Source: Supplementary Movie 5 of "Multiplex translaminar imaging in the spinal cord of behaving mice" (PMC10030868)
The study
The authors build a small wearable fluorescence microscope and implant a 0.7 mm glass microprism at the lateral border of the spinal grey and white matter. The prism turns the view by 90 degrees, so several laminae are imaged at once in awake mice.

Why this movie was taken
It is a pinch trial in a Tac1-GCaMP6f mouse, whose Tac1-expressing neurons carry the calcium indicator GCaMP6f (brighter when calcium rises). Top left: behaviour video of the restrained mouse on a spherical treadmill, with the microscope arrowed; a brief noxious pinch (above 500 g, about 1-2 s) is given to the tail. Bottom left: simultaneous calcium recording (about 43 fps), dorsal at top, ventral at bottom, about 75 µm from the prism face, four weeks after implantation; blood vessels look dark. Right: raw zoom-ins of boxes 1-3. The printed clock appears to be min:s:fraction, covering about 32 s. Left scale bar probably 100 µm, as in the matching figure; zoom-in bar length not known.

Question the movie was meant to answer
Does calcium in Tac1-expressing neurons change around a tail pinch, and if so when and where along the dorsoventral axis?

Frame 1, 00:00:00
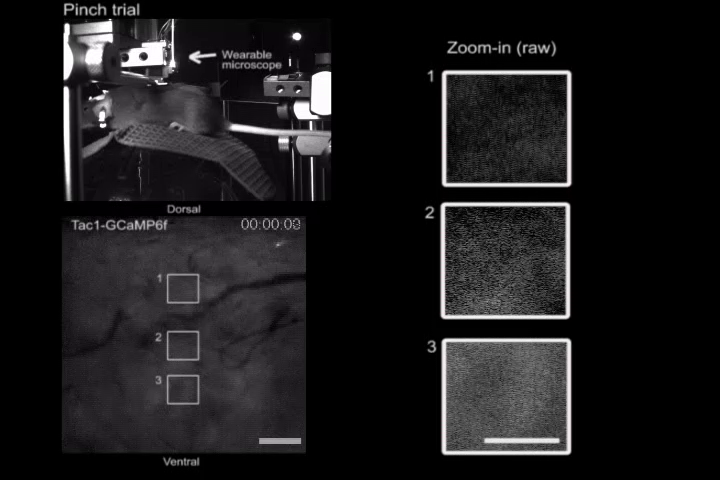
Tac1-expressing spinal neurons appear to be at a quiet baseline, with no cell body or process standing out in any of the three boxed regions and GCaMP6f giving only dim, diffuse fluorescence. Much of that haze is probably resting indicator in overlapping cell bodies and neurites, plus out-of-focus light. A small bright spot near the dorsal edge could be a process or cell with raised calcium, but one frame cannot separate activity from steady brightness. The dark, branching vessels crossing the tissue give fixed landmarks for judging whether later changes are calcium signals or cord movement.

Tac1 encodes the precursor of substance P and neurokinin A. In other work, spinal Tac1 neurons are mostly excitatory, are concentrated in the superficial dorsal horn and also occur deeper. A noxious tail pinch should fire nociceptors, whose central terminals release glutamate and peptides in the dorsal horn; local circuits then relay the input toward the brain and ventral motor networks. Depolarised Tac1 neurons admit calcium, which brightens GCaMP6f within tens to hundreds of milliseconds.

The mouse sits on the treadmill with its tail extended and no pinch evident, so this frame is the reference for whether, when and how deep a response appears.

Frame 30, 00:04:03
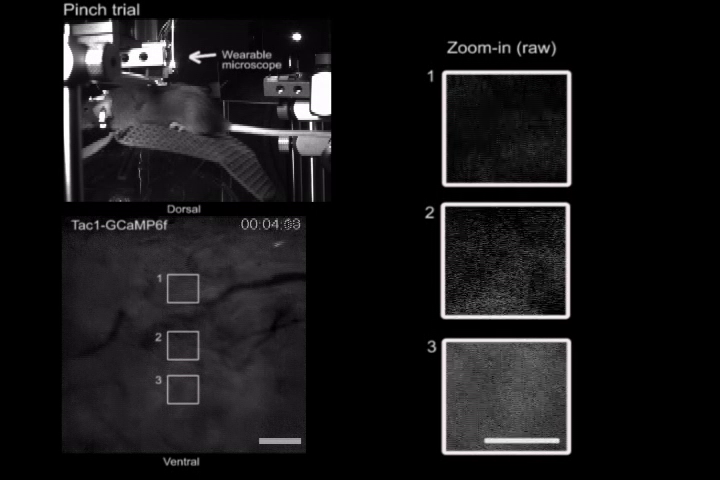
The Tac1-expressing neurons stay quiet through these four seconds of unstimulated rest. No cell body or process lights up in the three boxed regions, so none shows a resolvable calcium rise before the pinch. Sparse or subthreshold activity could still be hidden in the raw signal, because single spikes often give GCaMP6f changes too small to see by eye. The faint dimming of the boxes has no cellular outline and is probably bleaching or video processing rather than falling calcium.

The small bright spot near the dorsal edge persists throughout. GCaMP6f signals from brief firing usually fade within about a second, so this is more likely a steadily bright structure or autofluorescence than a single transient, although sustained firing is not excluded.

The vessels hold their positions and the mouse shows no obvious movement, with its tail still extended and unpinched. The cord is therefore stable enough for a later, cell-shaped brightening to be read as calcium entry.

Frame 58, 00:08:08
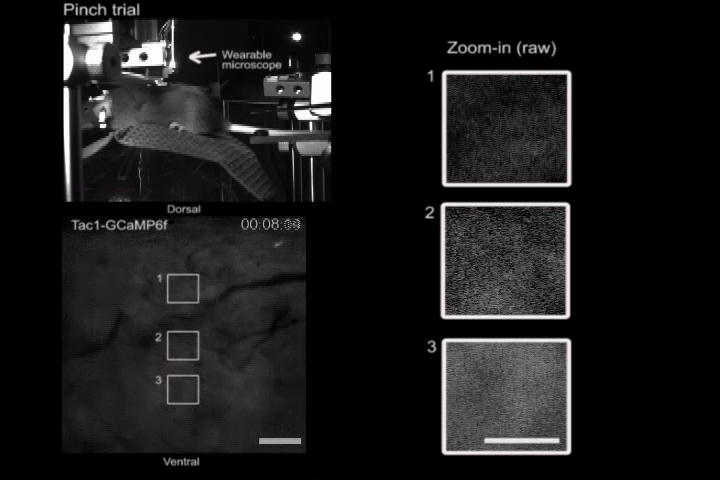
Tac1-expressing neurons still show no resolvable cell-body response, although the forceps that will deliver the stimulus have now reached the tail. They come in over the last second or two with their jaws open: the lower jaw lies under the tail and the tip of the upper jaw is clearly separate above it. The mouse does not flinch, so this is at most light contact, not noxious pressure.

From about 7 s all three boxes brighten evenly, and no soma or neurite stands out. Light touch could drive low-threshold afferents and raise calcium weakly across overlapping Tac1 neurites. A small focus shift or video processing would look much the same, so I would not call this a response yet. This rebound does make bleaching an unlikely cause of the earlier dimming, because bleached indicator would not recover this way.

The main vessels stay in place. If tail contact alone excites these neurons, the effect is too diffuse to separate from drifting background fluorescence.

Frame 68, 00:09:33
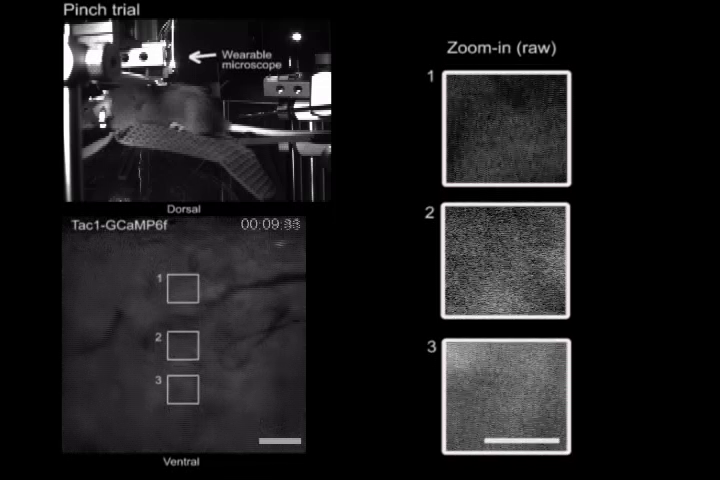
Tac1-expressing neurons are not yet receiving a pinch: the forceps slide along the tail toward the rump with the jaws still open, the lower one beneath the tail and the upper one clear of it. Fluorescence nevertheless keeps rising gently in all three boxes. The rise is spread almost evenly over the whole field, as expected from background light or focus, or from very weak, widespread input from light touch. No cell body lights up.

The one focal candidate is in box 3, the most ventral, where a diffuse patch brightens from about 9 s in the dorsal corner farthest from the fine vessel loop and persists. Weak calcium entry into neurites or an out-of-focus cell is possible. Without a cellular outline, a small focus change explains it equally well.

By the end, the cord itself has probably jogged slightly. The bright dorsal spot splits along the rostrocaudal axis and the vessels soften with it, supporting a steady structure that moves rather than a neuron falling silent. The trunk stays still, so handling of the tail is a likelier cause than a withdrawal reflex.

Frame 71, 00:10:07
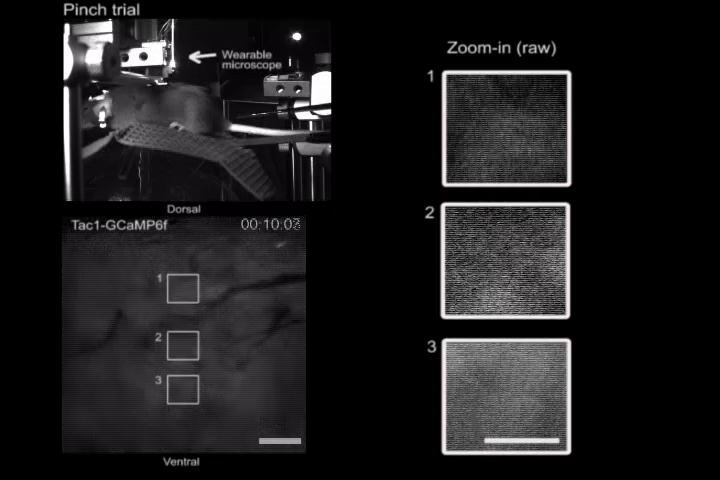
Tac1-expressing neurons still show no resolvable cell-body response over this half second, and the forceps jaws remain open around the tail, so nociceptors are probably not yet being driven. Fluorescence peaks at about 9.9 s and then starts to fall, together in all three boxes. A shared swing of this kind, with no cells standing out, points to background light or cord position more than to a laminar response, though a faint touch-evoked signal cannot be excluded.

The diffuse patch in box 3 fades back toward its surroundings. GCaMP6f could decay this fast after brief firing, but the loss comes as the cord is shifting, so a focus change is at least as likely. In box 2, a soft patch at the ventral edge grows slightly clearer and stays. It could be weak calcium entry in neurites or an out-of-focus cell, or tissue moving into focus.

The bright dorsal spot becomes compact again, which supports a steady structure carried by a moving cord rather than a neuron firing.

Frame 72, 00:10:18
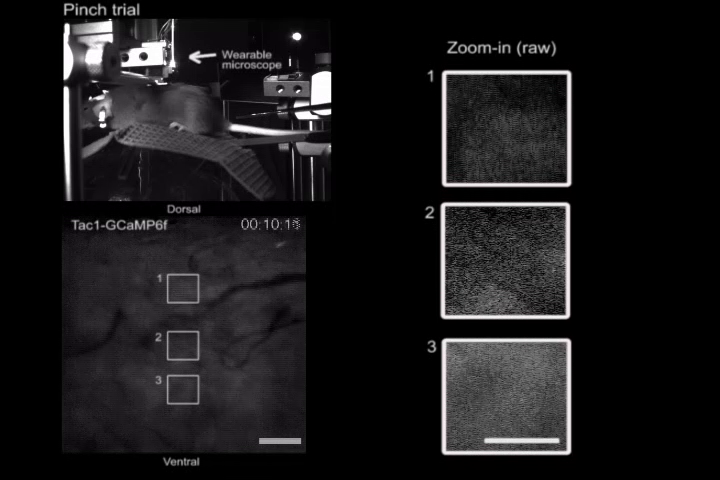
Tac1-expressing neurons still show no cell-shaped calcium signal, and the main event is a shared drop: fluorescence falls by roughly 15 to 35% in the three boxes within about 0.14 s. The fine vessel loop and the small branch dorsal to box 1 sharpen at the same moment. A loss this even, arriving as the tissue becomes clearer, fits the cord settling toward the focal plane or a refresh of the video better than many neurons falling silent together.

The soft patch at the ventral edge of box 2 now has a clearer, rounded upper border, mainly because the tissue around it looks darker. It could be a Tac1 cell body or a cluster of neurites. Because it sharpens together with the vessels, refocusing explains it at least as well as calcium entry. The diffuse patch in the dorsal corner of box 3 has faded further, which weakens the case for sustained ventral firing.

The forceps straddle the tail with a visible gap above it and the mouse does not flinch, so no nociceptor-driven response is expected yet.

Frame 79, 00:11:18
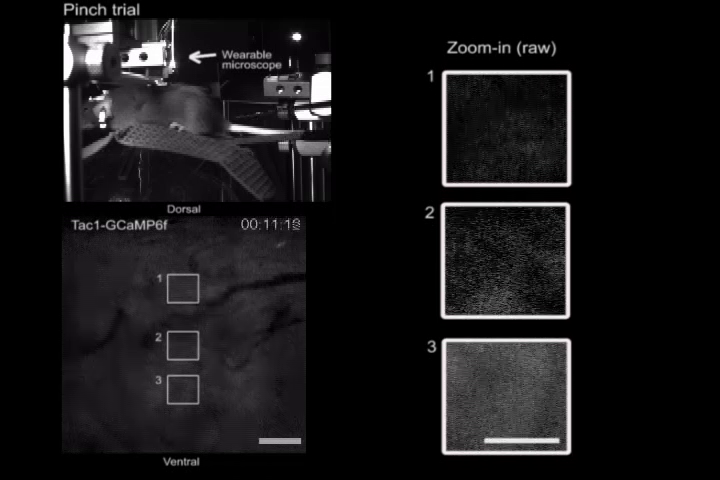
Tac1-expressing neurons still show no calcium rise over this second; instead, fluorescence falls gradually across all three boxes, by about half in boxes 1 and 2 and less in box 3. Such a shared, outline-free loss across the dorsoventral span is hard to explain by individual neurons falling silent. It brings the tissue back to where it was before the forceps arrived, so the whole swing since about 7 s looks more like changing background light or focus than a touch-evoked response, though weak input to overlapping neurites cannot be excluded.

The cord may also shift a little in depth: the fine vessel loop and the dorsal bright spot lose some definition, while the large vessel stays in place. The soft patch at the ventral edge of box 2 persists but loses its rounded border, which fits weakly resolved tissue better than a newly firing cell body.

The forceps still straddle the tail with open jaws, so this interval shows Tac1 neurons without noxious input and says nothing yet about how they treat a pinch.

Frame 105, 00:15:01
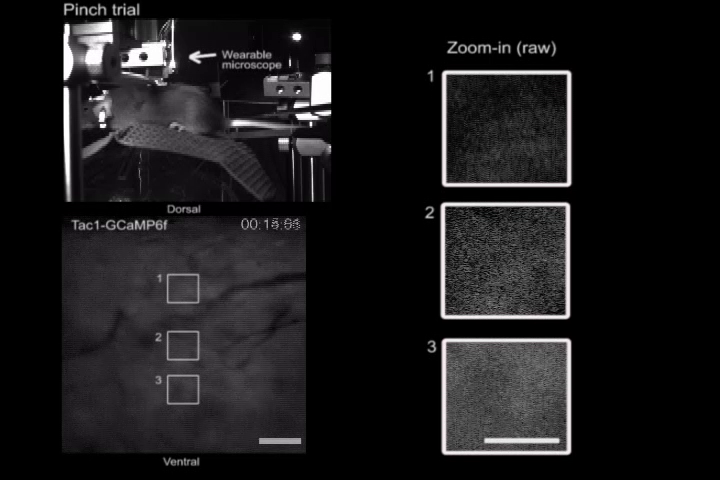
Tac1-expressing neurons are probably starting to respond as the pinch begins. The forceps first lift the tail base, from about 11.5 to 14 s, and the upper jaw then comes down, reaching the tail at about 14.5 s and continuing to close. Fluorescence is lowest near 13 s and climbs from about 14 s, roughly tripling in boxes 1 and 2 on their stretched display and rising less in box 3.

Unlike the even swell near 9 s, this rise becomes patchy by the end, with extra gain in and beside box 1 and around the level between boxes 2 and 3. That is what recruitment of particular Tac1 cells and neurites by nociceptor input would produce. The rump and trunk stay still, so the increase does not follow a withdrawal movement.

The dorsal bright spot fades while the tail is being lifted, so the cord may have moved slightly in depth, and that could add to the early, diffuse part of the rise. No soma stands out, and no laminar order can be read.

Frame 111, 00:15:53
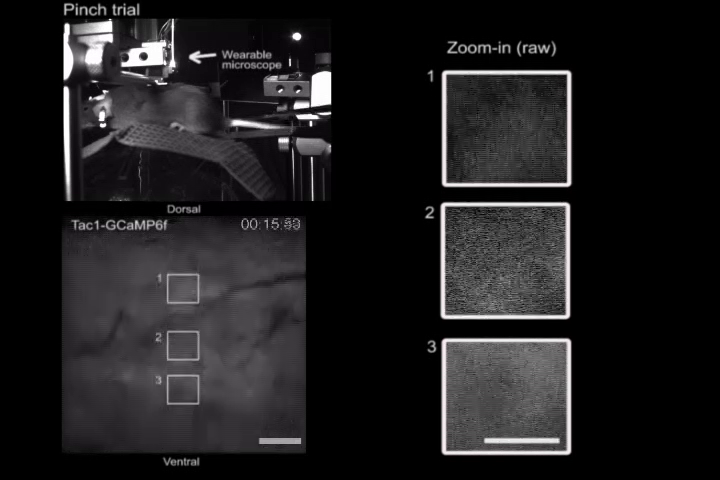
Tac1-expressing neurons are now probably showing a population calcium rise that grows as the forceps close on the tail. Fluorescence climbs gradually in all three boxes and then steps up across the field at about 15.7 s. The gain is uneven: it is strongest in and beside box 1, in a band flanking box 3 on both sides, and in the tissue toward the fine vessel loop. Dorsal and more ventral Tac1 neurites are therefore recruited in the same period, though no soma is outlined and no laminar order can be read.

The large vessel moves by no more than about 2 µm, so a sideways shift cannot explain the pattern. The fine loop fades as the tissue brightens; glowing neurites could wash it out, or the cord may have moved slightly in depth.

The trunk is still for most of this interval and only begins to edge backward at its end. Nociceptor input from the closing jaws is thus a likelier driver than movement, and in other work dorsal horn neurons answer a tail-base pinch with calcium transients that grow with pressure (PMC4853475).

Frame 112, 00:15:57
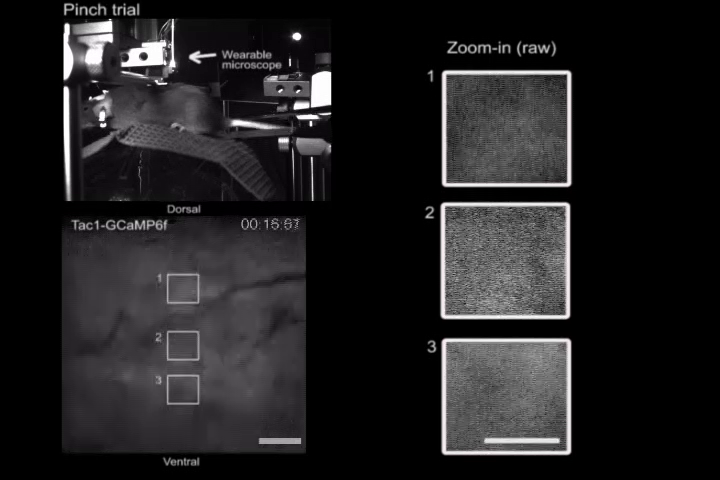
Tac1-expressing neurons are probably still gaining calcium at all three levels. Boxes 1, 2 and 3 all step up together over about 0.14 s, box 1 by the largest fraction. The wide view of the same tissue stays level here, because it stepped up a few tenths of a second earlier. The two displays are therefore not refreshed together, and the exact moment of this jump reflects the video as much as firing. No relay from one lamina to another can be inferred from it.

In box 2, the soft ventral patch returns where it lay before, beside a darker band, which fits a pre-existing structure becoming visible better than a newly firing soma. The band flanking box 3 and the tissue beside box 1 remain bright, and the main vessels hold their positions, so the population rise continues to look like calcium entry rather than displacement.

The forceps keep closing, and the trunk shifts very slightly back toward the tail. The first sign of a withdrawal movement thus comes after fluorescence has already begun to climb.

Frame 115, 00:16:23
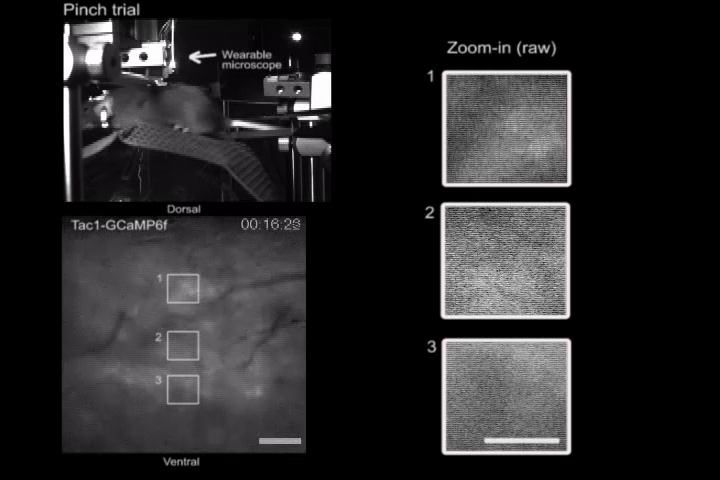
Tac1-expressing neurons are now probably firing as a population, with the first focal calcium rises near the dorsal end of the imaged span. Over about four tenths of a second, GCaMP6f brightens across the tissue. In box 1 a small bright spot appears, then a second beside it, probably active cell bodies or dense neurite clusters, though neither has a full outline. The band flanking box 3 brightens strongly, and a separate bright patch stands out in it ventral to the fine vessel loop. Boxes 2 and 3 gain more diffusely, so recruitment is dorsal and ventral but patchy.

The vessels stay within about 2 µm of their resting positions. Refocusing may contribute a little but does not easily explain such uneven gains.

The forceps are closing further, so rising force is a likely cause. At the same time the mouse's trunk and rump slide back and the hindpaw slips, a probable withdrawal reaction. From here movement grows along with fluorescence, and reflex-related activity may add to the nociceptor-driven signal.

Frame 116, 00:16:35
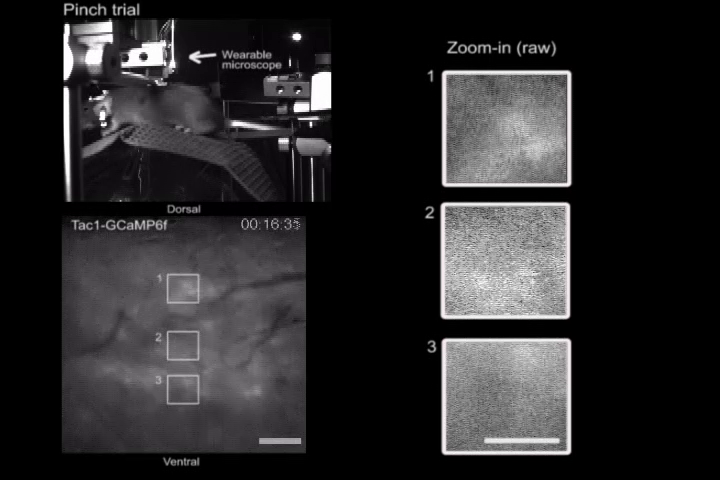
Tac1-expressing neurons are probably still accumulating calcium, and the response is becoming more focal. Over roughly 0.14 s, the two spots in box 1 brighten where they first appeared and stand out better from their surroundings. That fits continued firing in two cell bodies or neurite clusters, with GCaMP6f still climbing. In box 2, brightening is strongest in the ventral half, where small bright points emerge near the old soft patch. Box 3 gains most at its dorsal edge, on the side nearer the fine vessel loop, while the bright patch beyond it persists without clear further growth, so recruitment remains uneven.

The main vessels hold their course, which argues against sideways displacement as the cause. Some fine branches do look clearer, so refocusing may add to the gain.

The forceps are now almost at their tightest and the trunk and head shift strongly. Nociceptor drive should therefore be near its strongest, but movement-related input now overlaps it and the two cannot be separated.

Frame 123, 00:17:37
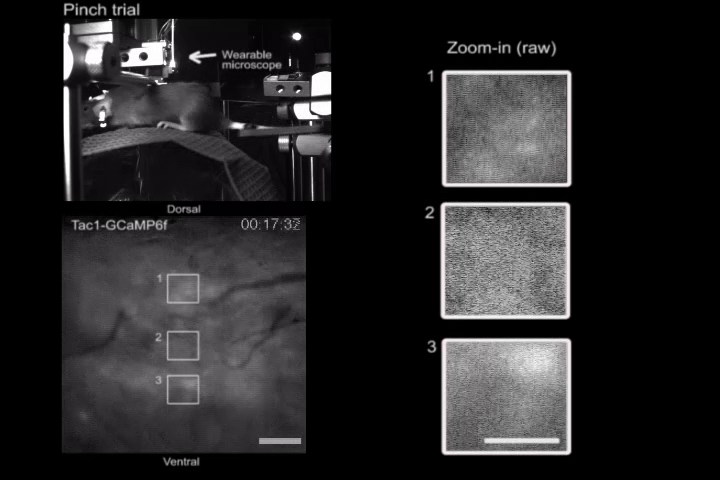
Tac1-expressing neurons probably reach their peak during the tightest grip and then begin to decline as it is released. Box 2 peaks at about 16.7 s and box 1 at about 17 s, the period when the forceps are most closed; by 17.1 s the jaws have reopened, and both boxes fall over the next half second. A third spot appears briefly in the ventral part of box 1, and the band flanking box 3 dims.

Box 3 behaves differently. A patch near its dorsal edge grows throughout and is brightest at about 17.4 s, roughly 30 by 20 µm, so it could be one cell with its proximal neurites or more than one cell. It lies toward the fine vessel loop, at the opposite corner from the weak patch seen near 9 s, so it is a different source.

The opposite changes, with vessels in place and clearer, argue against a uniform focus shift. By 17.1 s the hindlimb has stepped forward and the treadmill has turned, so motor-related or proprioceptive input could drive the late box 3 signal, as could slower nociceptor relay or release of the grip.

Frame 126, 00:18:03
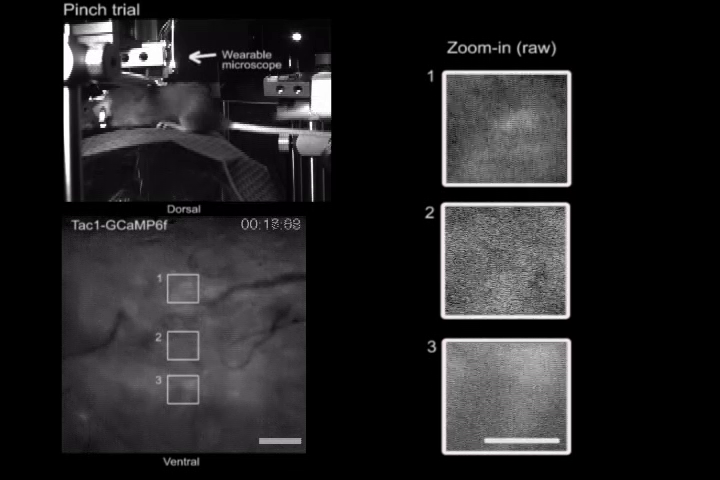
Tac1-expressing neurons are probably losing calcium now that the pinch is over. The jaws are already open as this interval starts; the forceps slide off and leave the field by about 18 s, with the tail straight and free. Fluorescence falls in all three boxes over the half second, as expected when nociceptor drive has stopped and GCaMP6f unloads its calcium.

The compact patch in box 3 loses almost half its contrast and fades toward a broad glow. The ventral firing there was thus brief, outlasting the release of the grip by only a few tenths of a second.

In box 1 the ventral spot is lost, the other spot lingers, and by the end a soft patch sits about 10 µm rostrocaudally from it, near the middle of the box. The vessels have moved by less than about 2 µm, so this is more likely a different Tac1 cell or neurite cluster than the old spot displaced.

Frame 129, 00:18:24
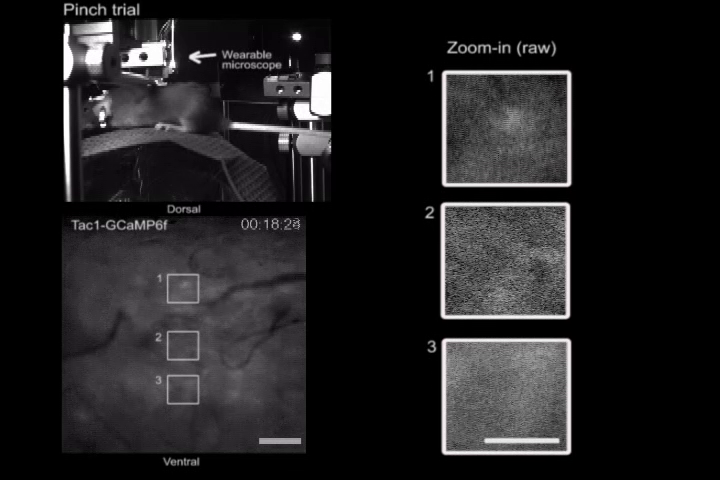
Tac1-expressing neurons are probably losing their broad calcium response now that the tail is free, while one dorsal site briefly brightens. Over about four tenths of a second, fluorescence falls in all three boxes, and the box 3 patch flattens into a weak glow, consistent with GCaMP6f decaying after nociceptor drive ends.

Box 1 holds the exception. The soft patch near its middle gains a little brightness at about 18.1 s while everything around it dims, tightens into a compact spot, and then fades more slowly than its surroundings. The vessels hold still, so this is probably a cell body or neurite cluster with late or renewed firing, perhaps driven by release of the tail, by afterdischarge or by movement. Part of its prominence, however, comes from the darker background.

Late activity is therefore present dorsally as well as in box 3. The hindpaw shifts slightly at about 18.1 s and the trunk is otherwise nearly still, so a small movement-related contribution remains possible.

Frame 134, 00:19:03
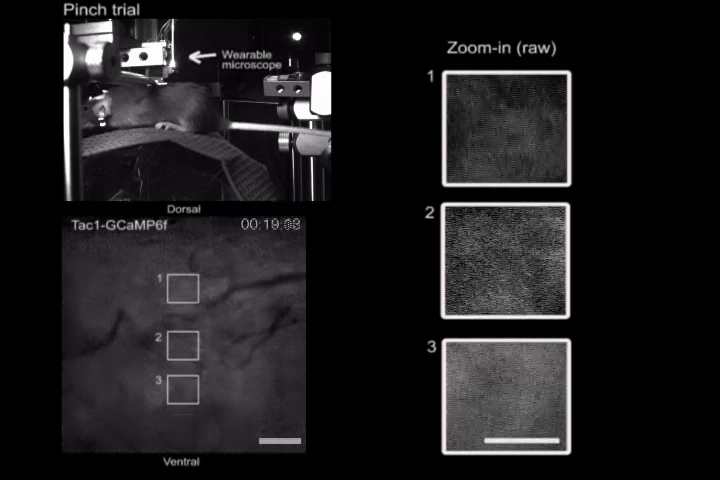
Tac1-expressing neurons are probably returning toward rest, about two seconds after the grip was released, with the last focal dorsal signal ending. The compact spot in box 1 loses half its contrast in about 0.3 s and has merged with its surroundings by 19 s, while the boxes as a whole darken more slowly. This rate fits GCaMP6f shedding calcium after a brief burst. The fine vessel loop is still recognisable while the spot disappears, so focus loss alone is an unlikely cause. Any afterdischarge or release response at this site was therefore brief.

Box 3 flattens to an even haze, and in box 2 the soft ventral patch becomes less prominent without vanishing, so no site is left firing visibly. The slower general decline keeps the patchy pattern of the earlier response, as expected if calcium is still clearing from the cells and neurites that were recruited.

The hindlimb stays planted and the tail straight, so nociceptor and reflex drive have probably both subsided.

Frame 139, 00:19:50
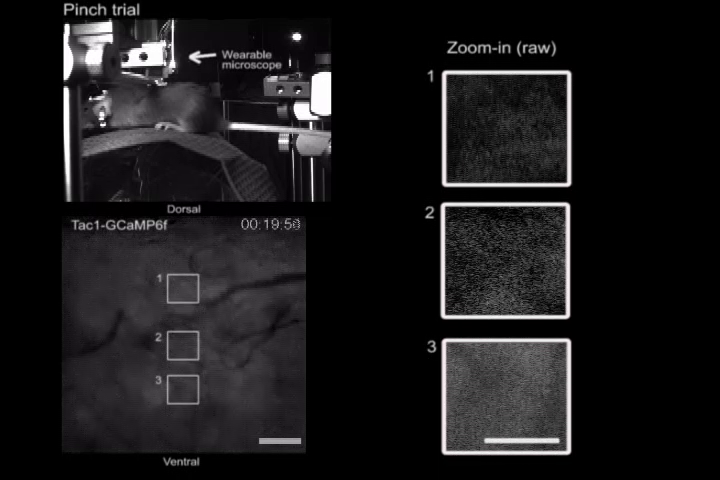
Tac1-expressing neurons are probably still sinking toward rest, with no renewed firing. Over about 0.7 s, GCaMP6f fluorescence falls gradually in boxes 1 and 2 and by a smaller fraction in box 3, and no soma or neurite lights up. The fluorescence that remains above the pre-pinch level still has a weakened form of the response pattern, which fits calcium being cleared from the neurites that were active. A similar shared dimming occurred before the clear response, however, so baseline drift probably contributes.

The fine vessel loop becomes clearer while the tissue darkens, so defocus is unlikely to explain the whole fall. A faint patch persists at the ventral edge of box 2; because it was there before the response, it is more likely resting fluorescence than lasting activity.

The hindlimb stays planted and the tail straight, so no visible reflex accompanies this recovery.

